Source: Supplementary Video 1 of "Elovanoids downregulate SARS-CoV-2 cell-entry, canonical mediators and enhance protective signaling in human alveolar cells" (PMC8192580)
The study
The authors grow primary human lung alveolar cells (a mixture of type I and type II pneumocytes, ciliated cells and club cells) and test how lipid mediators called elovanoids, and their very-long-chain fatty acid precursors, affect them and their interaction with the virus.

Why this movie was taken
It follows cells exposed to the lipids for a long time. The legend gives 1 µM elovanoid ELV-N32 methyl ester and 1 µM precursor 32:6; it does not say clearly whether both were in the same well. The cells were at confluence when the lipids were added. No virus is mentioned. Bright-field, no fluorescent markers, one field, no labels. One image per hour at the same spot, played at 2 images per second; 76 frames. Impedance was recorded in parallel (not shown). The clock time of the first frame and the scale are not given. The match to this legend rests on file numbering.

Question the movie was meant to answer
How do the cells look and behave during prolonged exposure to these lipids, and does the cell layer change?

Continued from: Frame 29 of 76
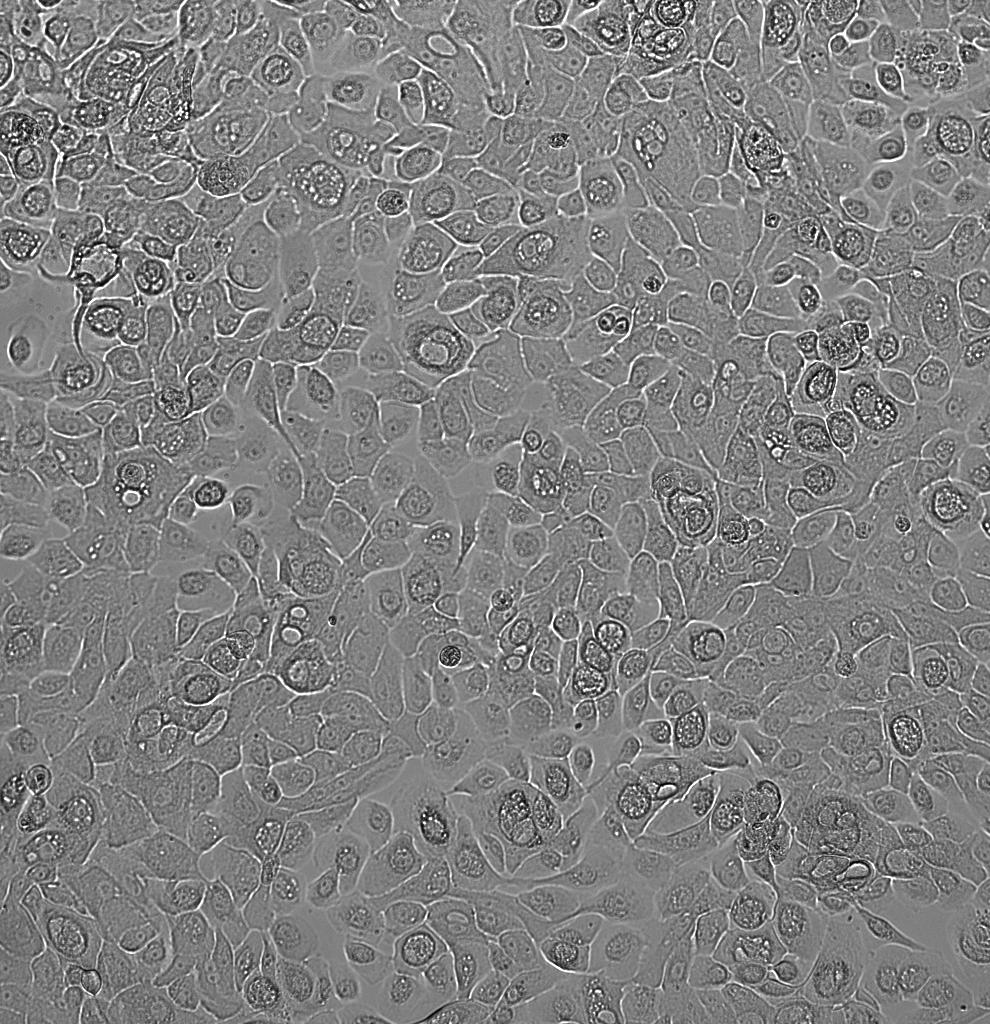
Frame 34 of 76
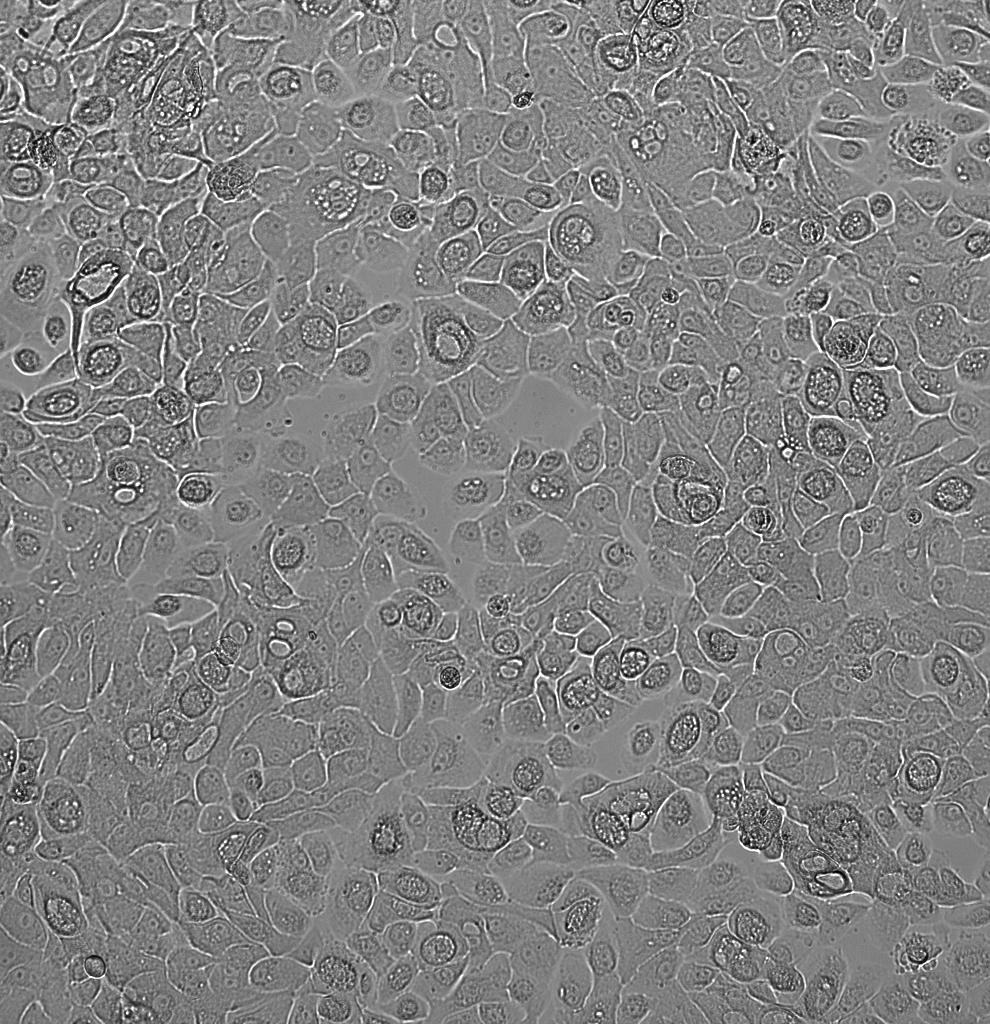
The epithelium is loosening most through its middle, where cells regroup into islands and leave broader openings between them. Left of centre, the tapered tail disappears within an hour as its cell broadens, supporting delayed rear release. Over the next few hours neighbours pull away and a smooth area widens there; another spreads near the centre, mostly in the last two hours. Cells within each island keep their borders, so contraction and migration probably overcame adhesions between groups rather than cells dying en masse. Very thin lamellae may still span these areas.

Elsewhere coverage improves: cells fill the sharp-edged lower-right opening, and a large granular cell occupies the smooth area at far left. The neighbouring lower-right cluster darkens and compacts beside new clear space, suggesting local contraction. The strand at left remains intact.

The compact central pair is no longer distinct, and a flatter vesicle-containing cell lies there instead; spreading, overgrowth or engulfment could explain this. The rounded cell below centre stays compact. This redistribution cannot be attributed to the lipids.

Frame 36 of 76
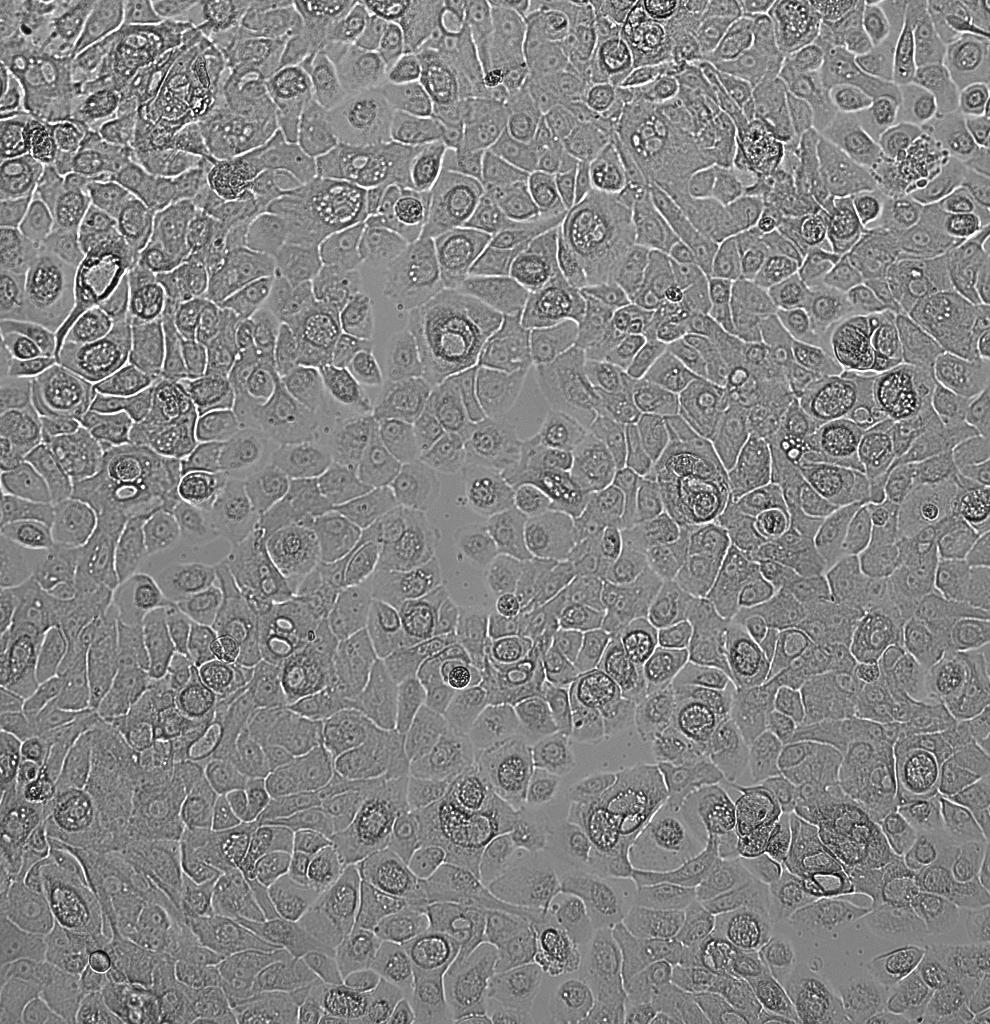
The epithelium is refilling its central opening while loosening beside it, so the islands are still exchanging neighbours rather than separating for good. Cells from above and below spread into the broad central space within two hours, leaving a small notch. Yet clear space just below the centre roughly doubles, a channel lengthens between the left island and the large vacuolated cell, and the lower right loosens too, so total coverage does not improve. Collective crawling against uneven adhesion explains this better than cell loss.

Surface blebbing shows different time courses. Left of centre, a cell grows a granular fringe for one frame and then spreads smoother; the granular lower-right cell also becomes a smooth oval. At upper right, a granular cell stays beaded for the whole interval, with beads scattered widely around its body. Beads alone can't tell persistent blebbing from early apoptosis. Its neighbours remain spread.

On the right, a dark granular cell curves tightly around a smaller neighbour. Early engulfment or simple crowding could explain that.

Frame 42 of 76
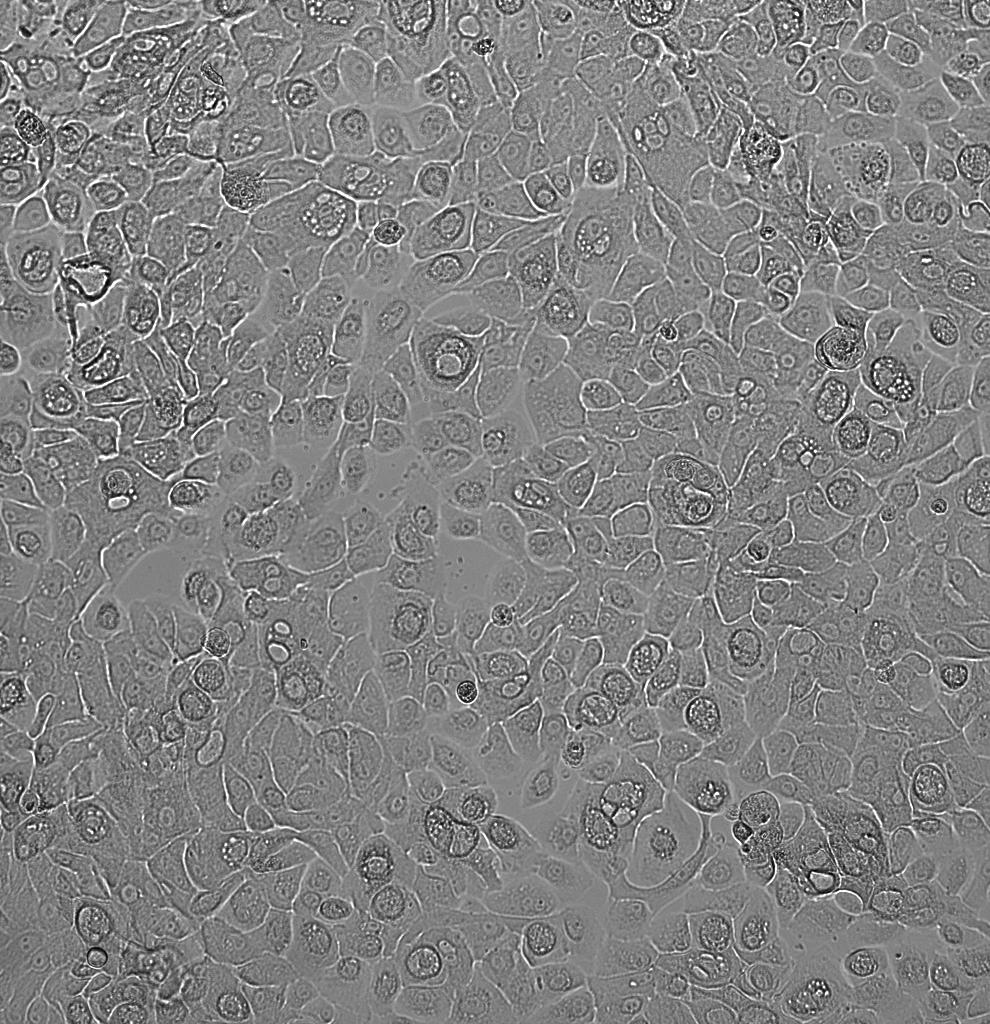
The epithelium keeps moving its weak points around: within about three hours, cells elongate and spread into the channel beside the large vacuolated cell, closing most of it, while clear space opens below, left of centre, and a sharper opening appears farther left. Cells at these new edges are stretched but mostly still joined to neighbours, so the same crawling that closes one opening probably pulls another apart.

At the left, the long strand persists for about two hours, then loses its link to the lower-left cells as the clear patch becomes broader and more compact. A shorter dark link then runs downward, suggesting that tension is released and redirected through another attachment.

The beaded upper-right cell stays beaded as it shifts place, but it is now broad with a visible centre, which favours a living, blebbing cell over a fragmenting one. The fringed cell near the bottom is now smooth, again favouring reversible blebbing or ruffling. The curved cell on the right has become a compact body with nested outlines, compatible with engulfment or stacking.

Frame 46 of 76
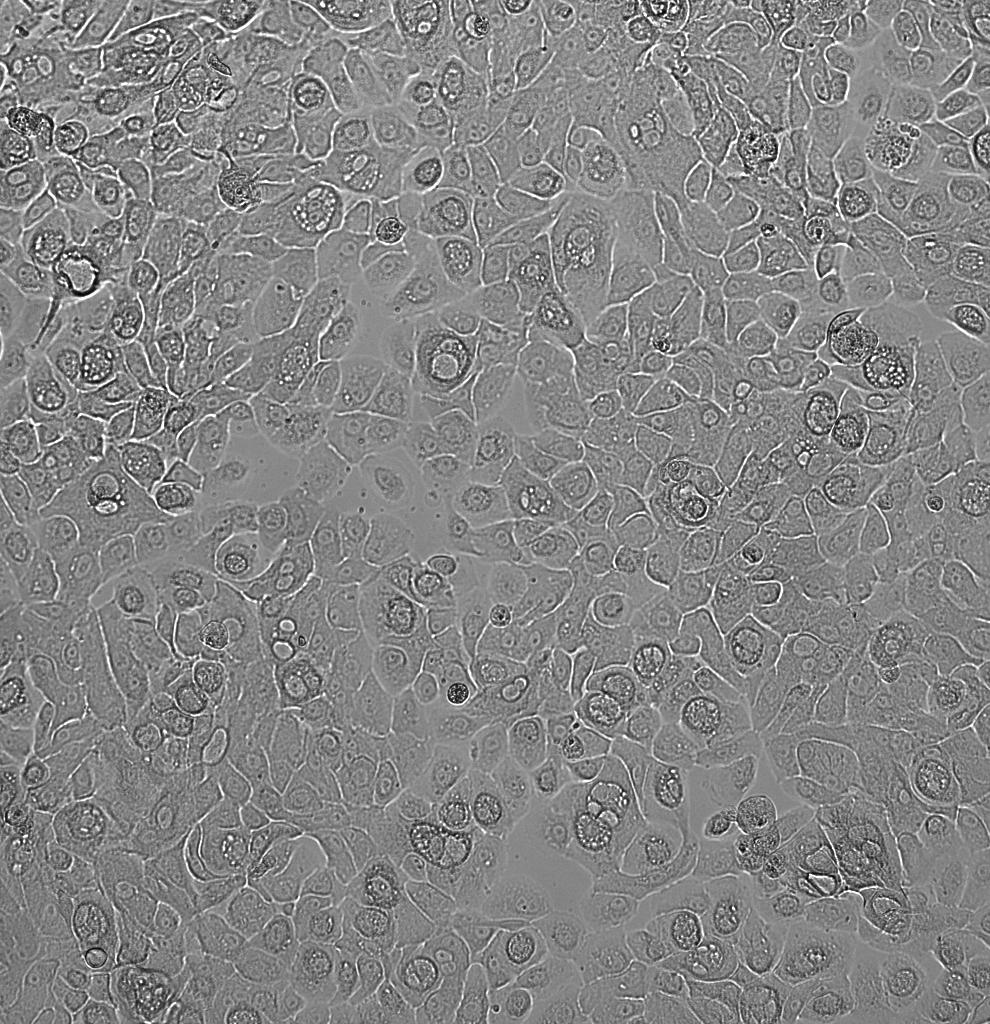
The epithelium is still exchanging one opening for another, but the cells left of centre are now more scattered than in previous rounds. The sharp opening farther left is nearly covered within about two hours as its neighbours spread into it, and the one just below centre shrinks by about half. Meanwhile the smooth space above broadens, leaving a few thin, flat cells with little visible contact, and another clear area grows near the lower centre. Probably cells crawling to cover one site pull on weaker junctions elsewhere. These pale cells keep distinct nuclei and broad shapes, so spreading fits better than death, and faint lamellae may extend farther than the contrast shows.

Beside the closed site, a cell grows a beaded fringe and is smooth and rounded an hour later. The broad upper-right cell does the reverse: it is smooth at mid-interval and densely beaded again an hour later. Both fit reversible blebbing rather than a one-way route to death.

At left, the tapered strand gradually swings sideways without retracting, suggesting its attachment is being carried by moving neighbours. The compact cell below centre hasn't respread.

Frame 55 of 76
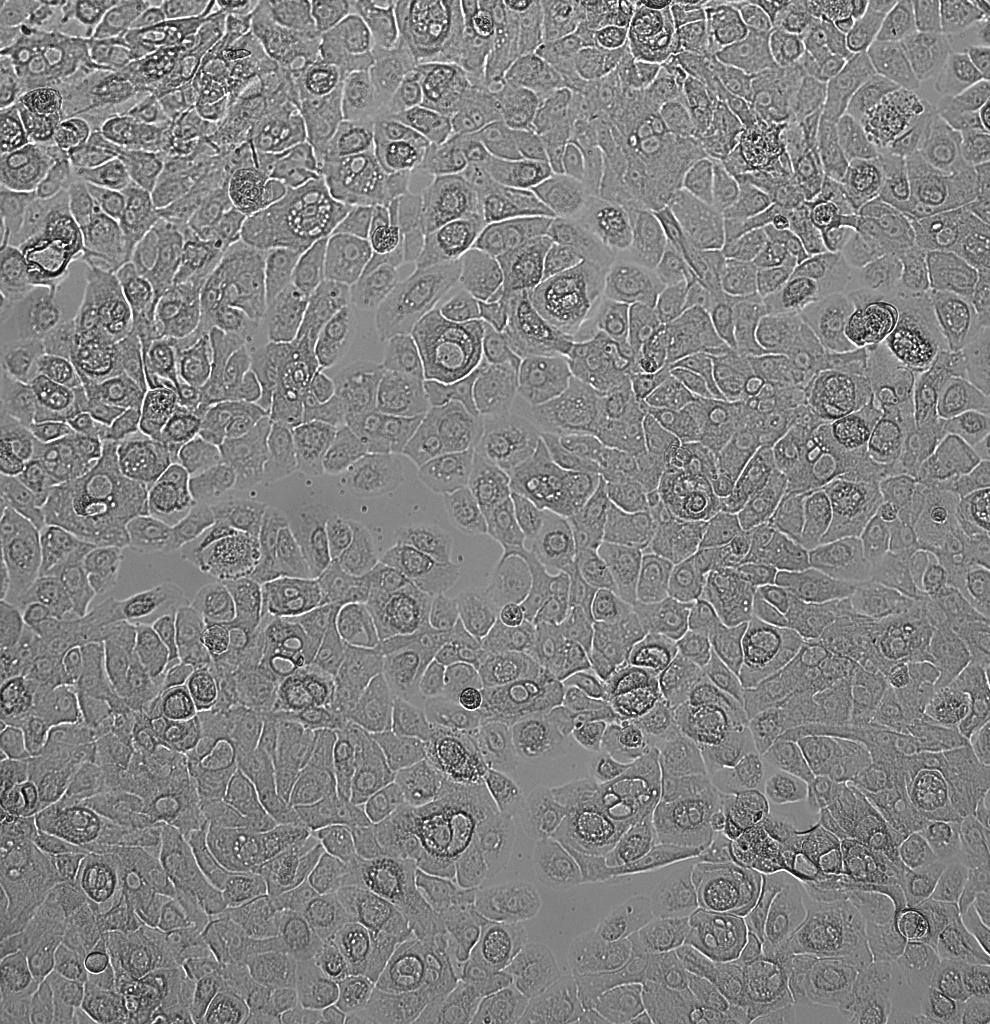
The epithelium is opening faster than it closes while tension concentrates into fewer, stronger links. Openings left of centre and near the lower centre enlarge, and the one below centre, small at first, re-expands to more than twice its size. At left, the swinging strand shortens and is gone within about five hours, leaving the clear patch irregular above a broader smooth area with one flat cell. The attachment probably let go. At lower right, the compact cluster is drawn into dark strands reaching a round cell by mid-interval, and inward-curving edges persist beside clear space, consistent with sustained actomyosin pulling between anchored cells.

Above centre, a large, broad vesicle-rich cell contracts into a thicker oval and neighbours occupy the space it leaves. The large vacuolated cell below becomes more closely bordered. Rearrangement still restores coverage locally.

The upper-right cell becomes broad, smooth and nucleated for about four hours and is beaded again near the end, so it is alive enough to spread between bouts of blebbing. The compact cell below centre hasn't respread. Adjacent cells remain spread, so damage isn't visibly propagating, but a lipid effect can't be inferred.

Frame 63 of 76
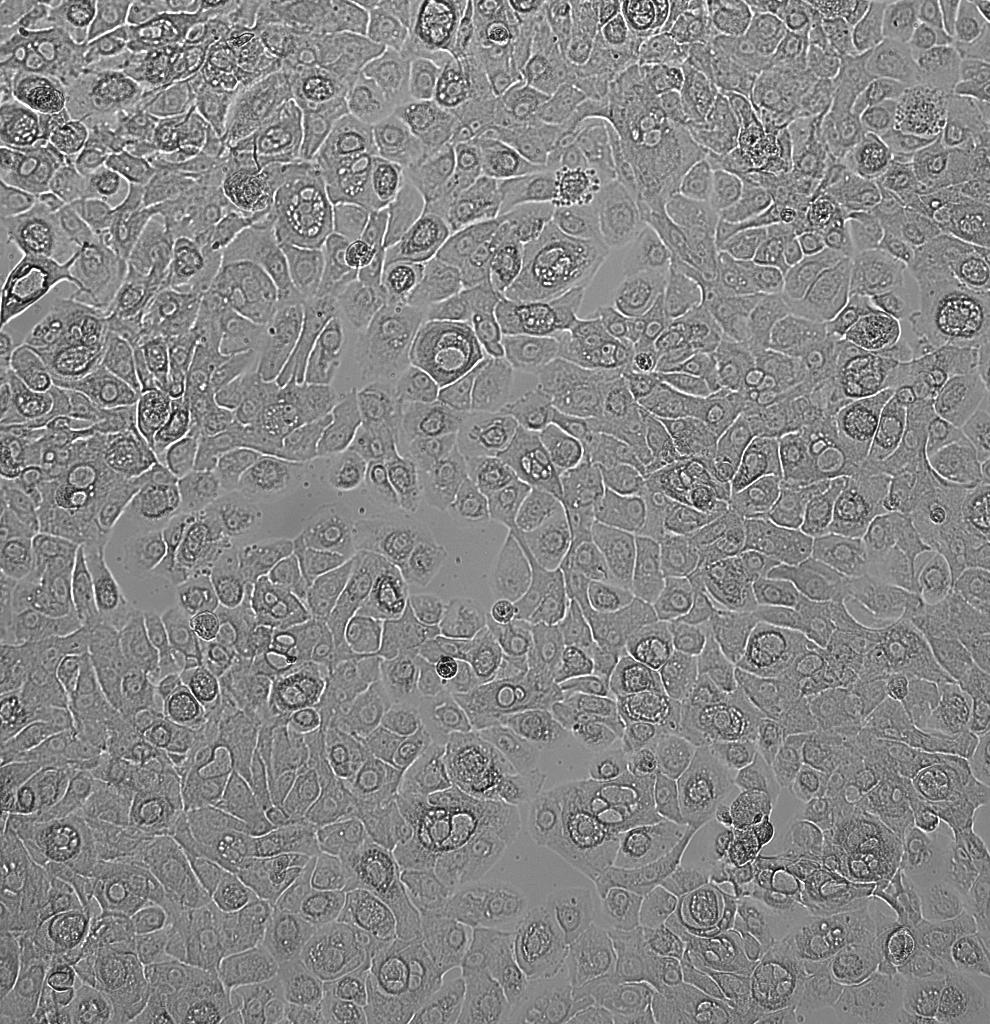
The epithelium is remaking its tension-bearing links in new directions while coverage keeps moving between sites. At the left patch, taut strands reappear within a few hours, now reaching a neighbour to the right and cells below, while vesicle-rich cells fill much of the smooth area beneath. My loss of attachment there was therefore temporary. At lower right, the long arched process disappears after mid-interval and cells fill the space below it, as expected if tension fell and neighbours crawled in.

A channel beside the large vacuolated cell widens for about five hours, then is largely re-covered, but the left-central opening persists and extends leftward. Two small adjoining cells appear at its upper edge late on, possibly daughters.

On the right, the nested body becomes one granular cell within an hour, leaving engulfment unproven, and its large neighbour moves away intact. A cell above centre gains a beaded fringe only in the last hour; its outcome is open. The compact cell below centre is carried along unspread.

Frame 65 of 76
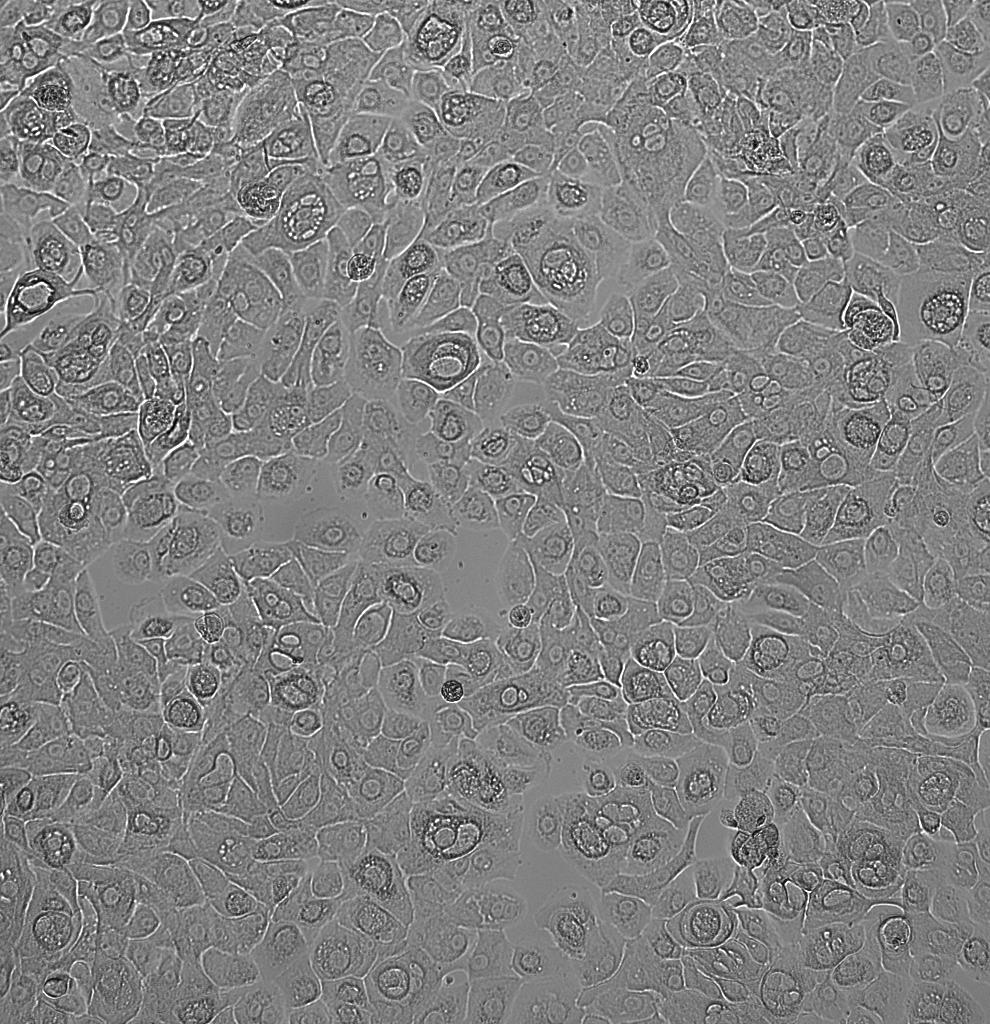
Cells above centre are regaining smooth, spread shapes, so much of this surface activity is again reversible. The fringed cell whose fate I left open loses its beads within an hour and a smooth, nucleated cell occupies its place, favouring blebbing or ruffling over apoptosis. Another fringed cell, inside the left-central opening, also becomes smooth by the second hour and helps narrow that side. The broad upper-right cell smooths once more too. A dense, beaded mass to its left is different: it has kept its place and texture since the first frame, so it is probably old dead material or a compact cluster rather than a cell caught mid-bleb.

Below the first cell, the large vesicle-rich oval draws back, exposing more clear space in the first hour, then extends a broad thin margin over much of it. This probably reflects actin-driven protrusion after contraction. A new opening appears between the large vacuolated cell and cells below, so coverage is still being traded.

On the right, a dark crescent again wraps a granular cell; stacking or engulfment remains possible. A granular cell lower down rounds up bright-edged, perhaps entering mitosis or detaching. The compact cell below centre remains unspread.

